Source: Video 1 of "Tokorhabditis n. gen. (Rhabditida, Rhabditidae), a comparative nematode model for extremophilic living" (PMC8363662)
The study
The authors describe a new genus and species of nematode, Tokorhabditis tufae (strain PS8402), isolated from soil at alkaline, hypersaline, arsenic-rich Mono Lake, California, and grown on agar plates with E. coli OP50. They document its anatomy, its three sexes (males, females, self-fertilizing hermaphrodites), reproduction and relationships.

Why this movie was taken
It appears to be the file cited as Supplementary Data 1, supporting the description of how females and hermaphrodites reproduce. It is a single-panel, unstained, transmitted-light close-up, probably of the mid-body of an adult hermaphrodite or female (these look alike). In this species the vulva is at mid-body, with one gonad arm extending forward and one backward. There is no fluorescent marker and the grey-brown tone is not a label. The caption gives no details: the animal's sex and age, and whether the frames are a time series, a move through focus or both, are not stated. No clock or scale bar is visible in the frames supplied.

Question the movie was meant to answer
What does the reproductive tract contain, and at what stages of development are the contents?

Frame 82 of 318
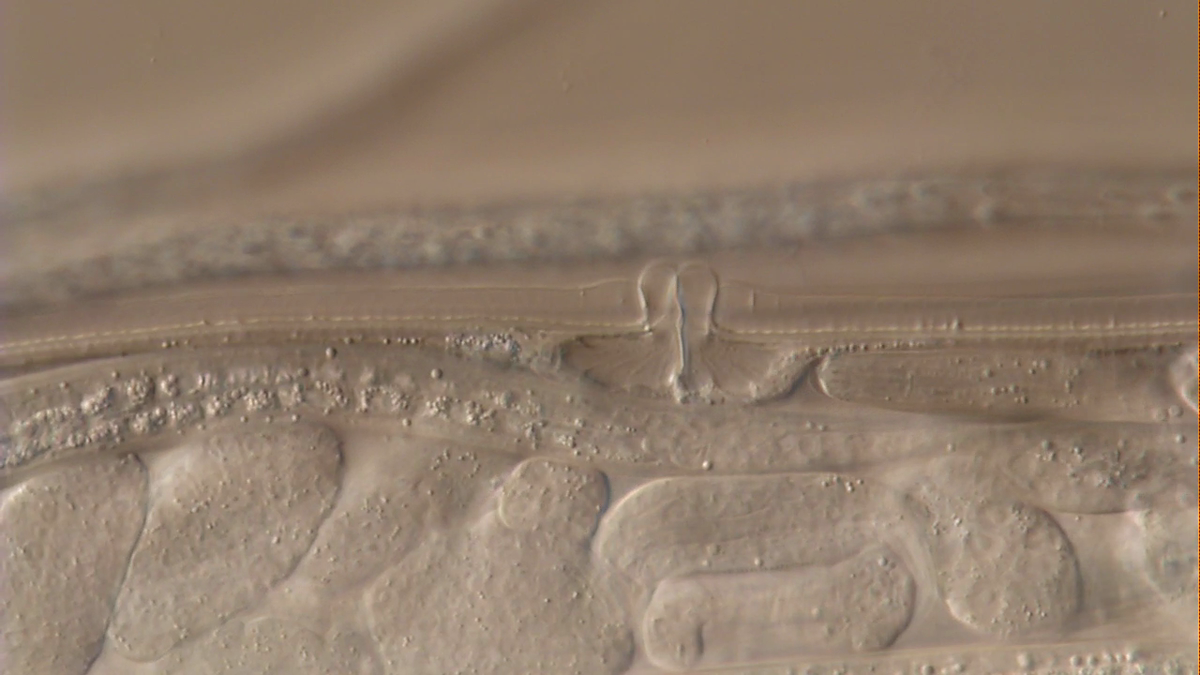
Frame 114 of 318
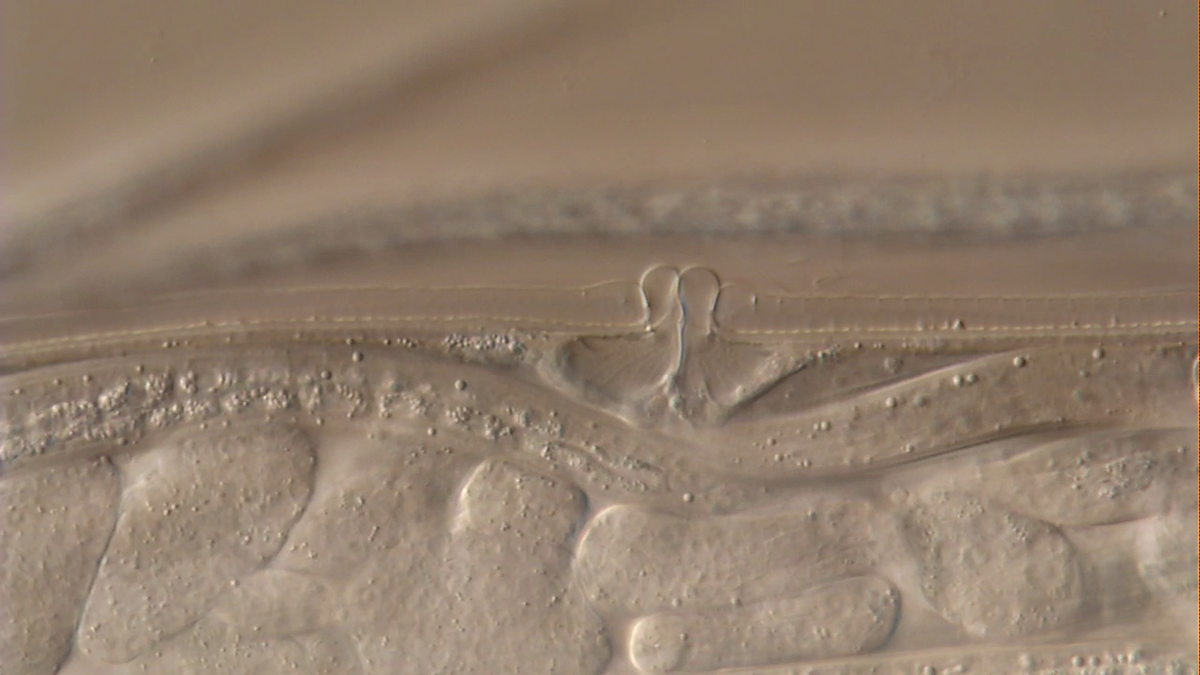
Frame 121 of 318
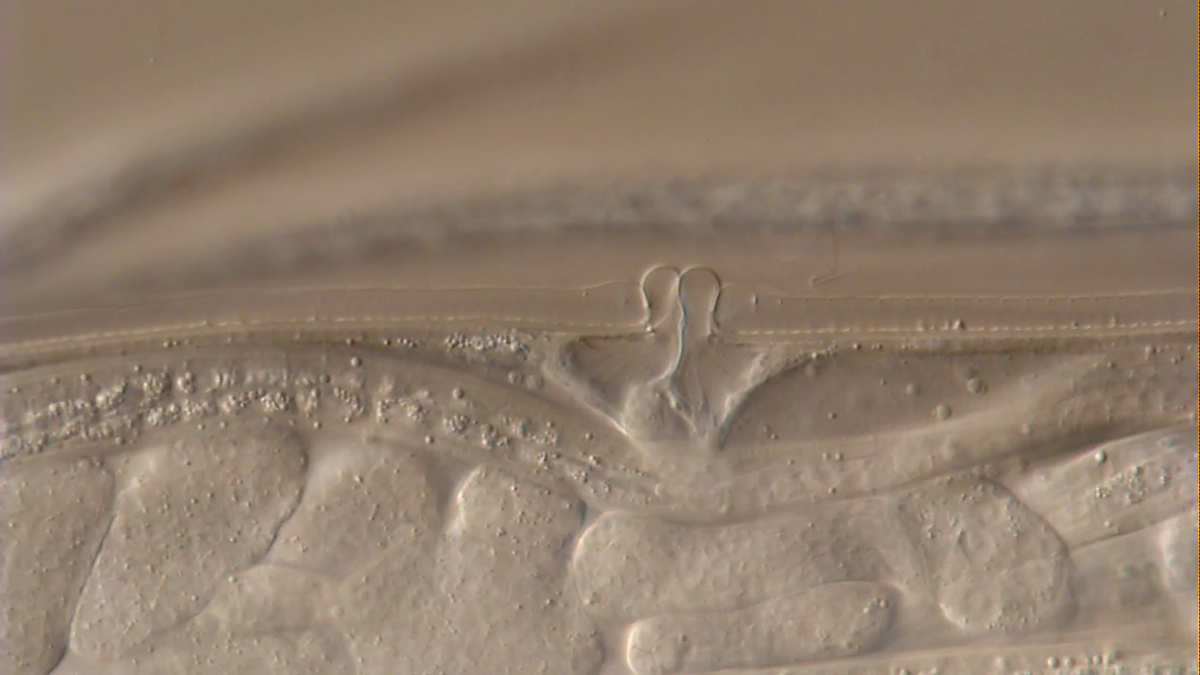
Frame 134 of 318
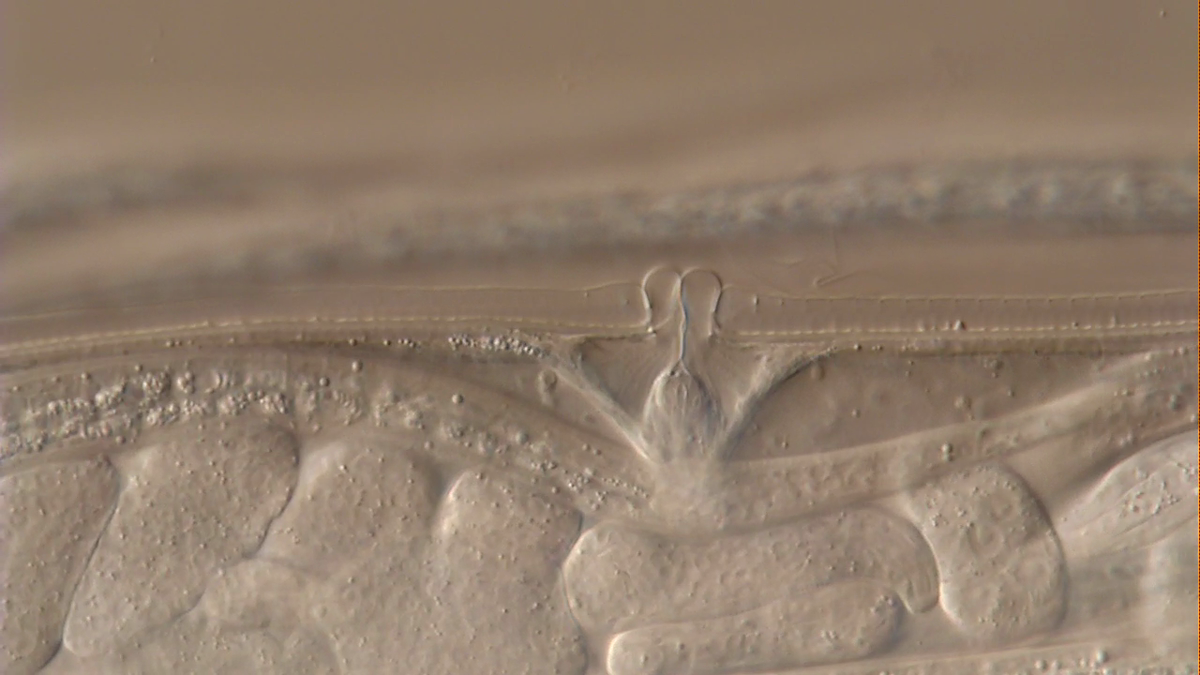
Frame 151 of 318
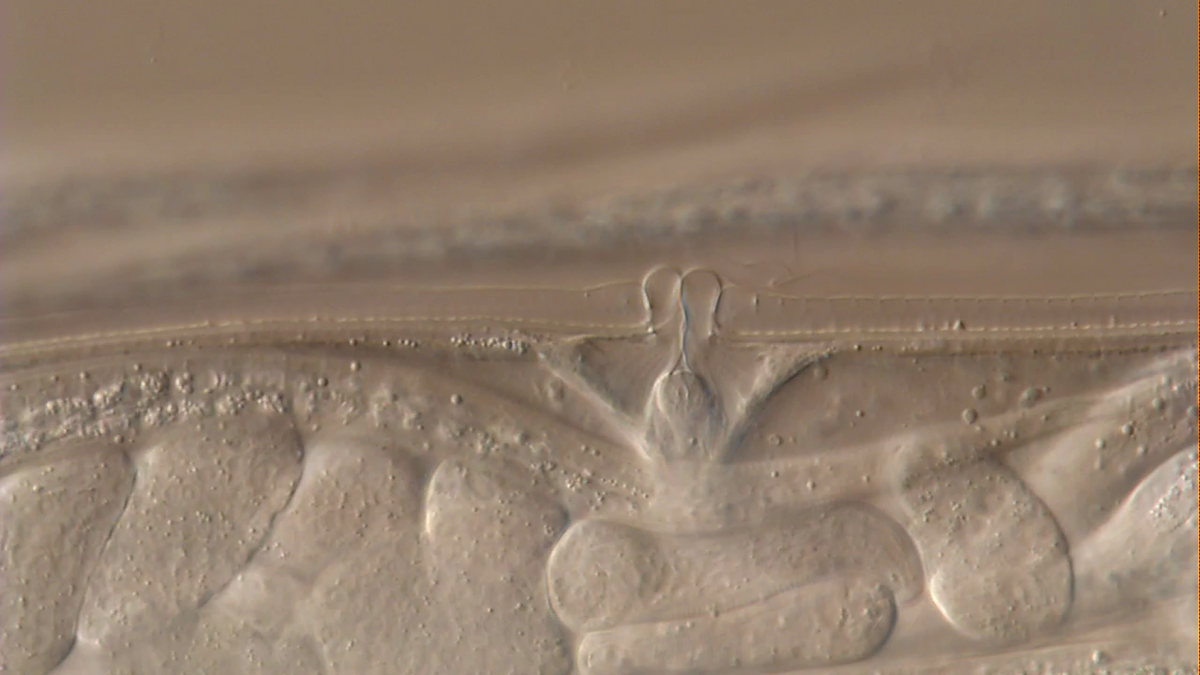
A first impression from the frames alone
The birth passage changes to a deep funnel and does not return to its earlier form after birth. Seen: before about frame 91 the passage is short, with a shallow basin beside it. By 109-121 it is a deep wedge with straps to the body wall. The lips close within a few frames of the exit, but the inner passage stays a long pleated channel with straps still angled as a V through to 318. So lips and inner passage recover at different rates. Inference: simple elastic recoil would explain the lips but not the persisting funnel. Sustained muscle tone, a passage now joined to the uterine lumen, plastic stretching, or the gut and brood holding it in place are alternatives. It may be a lasting parturition-ready state that would ease the next birth.

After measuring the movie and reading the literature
Birth canal stays funnel-shaped briefly after a birth
In one birth by one live-bearing worm, the inner birth canal is drawn from a shallow cup into a deep funnel as a young worm pushes in, and it is still a funnel when the clip ends although the outer lips shut at once; what holds it, and for how long, is untested.

What cannot be settled comes first. The clip holds one birth in one mother; no second birth, empty uterus, focal series or muscle reporter is available, so the cause and duration of the funnel are untested.

What is seen is clear. At the start the tissue around the vagina is a shallow cup with the gut beneath it. By frame 121 it is a deep wedge held by oblique straps. The juvenile leaves in frames 192-195; the lips are shut by about 196-198, yet the inner canal remains a long pleated V to the last frame. By eye its depth goes from about 72-78 px to 160 px with the juvenile inside, then 135-145 px for 122 frames. The core resembles frame 1 at 0.81 early, 0.40 just after birth and 0.50 at the end, while the lips recover from 0.27 to 0.88. The small rise in the core leaves room for a slow return. Focus drifts modestly, but the shape passes through continuous intermediates.

The change begins before the canal is entered. The tip presses the right flank and slides under the vagina at frames 92-104, and the uterus opens beside it. This suggests that the juvenile pulls the wall inward and that an open, filled uterus then holds it, while the lips close because nothing lies between them.

The evidence for that is moderate. In one earlier approach the flank looks flattened while the tip touches it and bulges out again when it backs off, incompletely. Correlation with independent early frames did not show the recovery (0.41-0.45, then 0.44-0.48), and my first, favourable version used a reference inside the tested window, so I withdrew it. Also, the funnel is already near its lasting depth at frames 196-199, before the next juvenile reaches it. Fluid, wall tone, a relaxed sphincter or stretching may contribute.

The paper describes a vagina that loses its fold after births, a junction sphincter, and a role in passing juveniles while sealing the tract. It does not describe this change; its vulval figures show compact forms, including a mature hermaphrodite of unstated birth history. Births come at most about 1.5 per hour on average and the frame interval is unknown, so 'does not return' means only 'not within this clip'. A lasting birth-ready state is not shown.

Filming successive births in one mother, including a moment when the uterus beside the canal is empty, would separate held-open from stays-open.

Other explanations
1. Junction or sphincter stays relaxed or open for a while after being forced (about 25% as the main cause; overlaps with the best explanation). For: persistence at f196-199 without contact; the closed right edge of the cup is not seen again in the clip. Against: no direct evidence; no muscle marker; never an empty uterus.
2. Sustained muscle contraction pulling the canal inward (about 5%). For: straps look taut. Against: onset follows juvenile contact. Untested.
3. Plastic stretching (about 6%). For: the inner part stays long and pleated; the flank's return before birth was incomplete by eye and absent by correlation. Against: a mature hermaphrodite with a compact form (Fig. 4F), history unknown.
4. Focus change or body roll (about 4%). For: focus drifts; gut overlaps the funnel tip. Against: continuous intermediates; lips and lumen visible throughout; contour beneath the gut moves.
Unfinished slow recoil is compatible with 1-3: core similarity to f1 rises 0.40 to 0.50 while depth shows no shortening; frame interval unknown.

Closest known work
Nearest: PMC8363662 (source, opened): same animal and tissue, static young and mature shapes, sphincter, proposed passage-and-sealing role. Left as new: the time course in 1 birth, with lips closing by ~f198 and the inner canal still drawn out 122 frames later.
PMC9400524 (opened, passages): two sister species, same wording on the vagina, vulval micrographs not viewable; no birth dynamics in the passages.
PMC10325857 (opened, passages): T. tufae embryo growth and eggshell; no vaginal mechanics in the passages.
PMC5142809 (opened, passages): C. elegans uv1 cells at the uterine-vulval junction are deformed by each passing egg, and egg accumulation promotes the active state. Same idea of contents deforming the junction; differs in egg-laying and calcium imaging, and no retained shape in the passages.
PMC12633729 (opened, passages): internal pressure affects C. elegans egg release; analogy only.
Searches cover openly licensed titles and abstracts only and returned no time course of vaginal recovery after nematode live birth; the Sudhausia description was not retrieved.

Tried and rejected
Body-wall template tracking jumped and was replaced by stepwise lip-base tracking. Strap angle by structure tensor was incoherent before birth and not used. The f85-referenced evidence that the flank recovers was withdrawn because its reference lay inside the tested window; the independent-reference version shows no meaningful recovery, and the left strap moves further from the early form (0.61-0.66 to 0.29-0.34). That region includes gut and juvenile texture, so it is a weak test either way. Dating the movie from dauer crawling was abandoned. No lengths in micrometres: the movie has no scale bar.

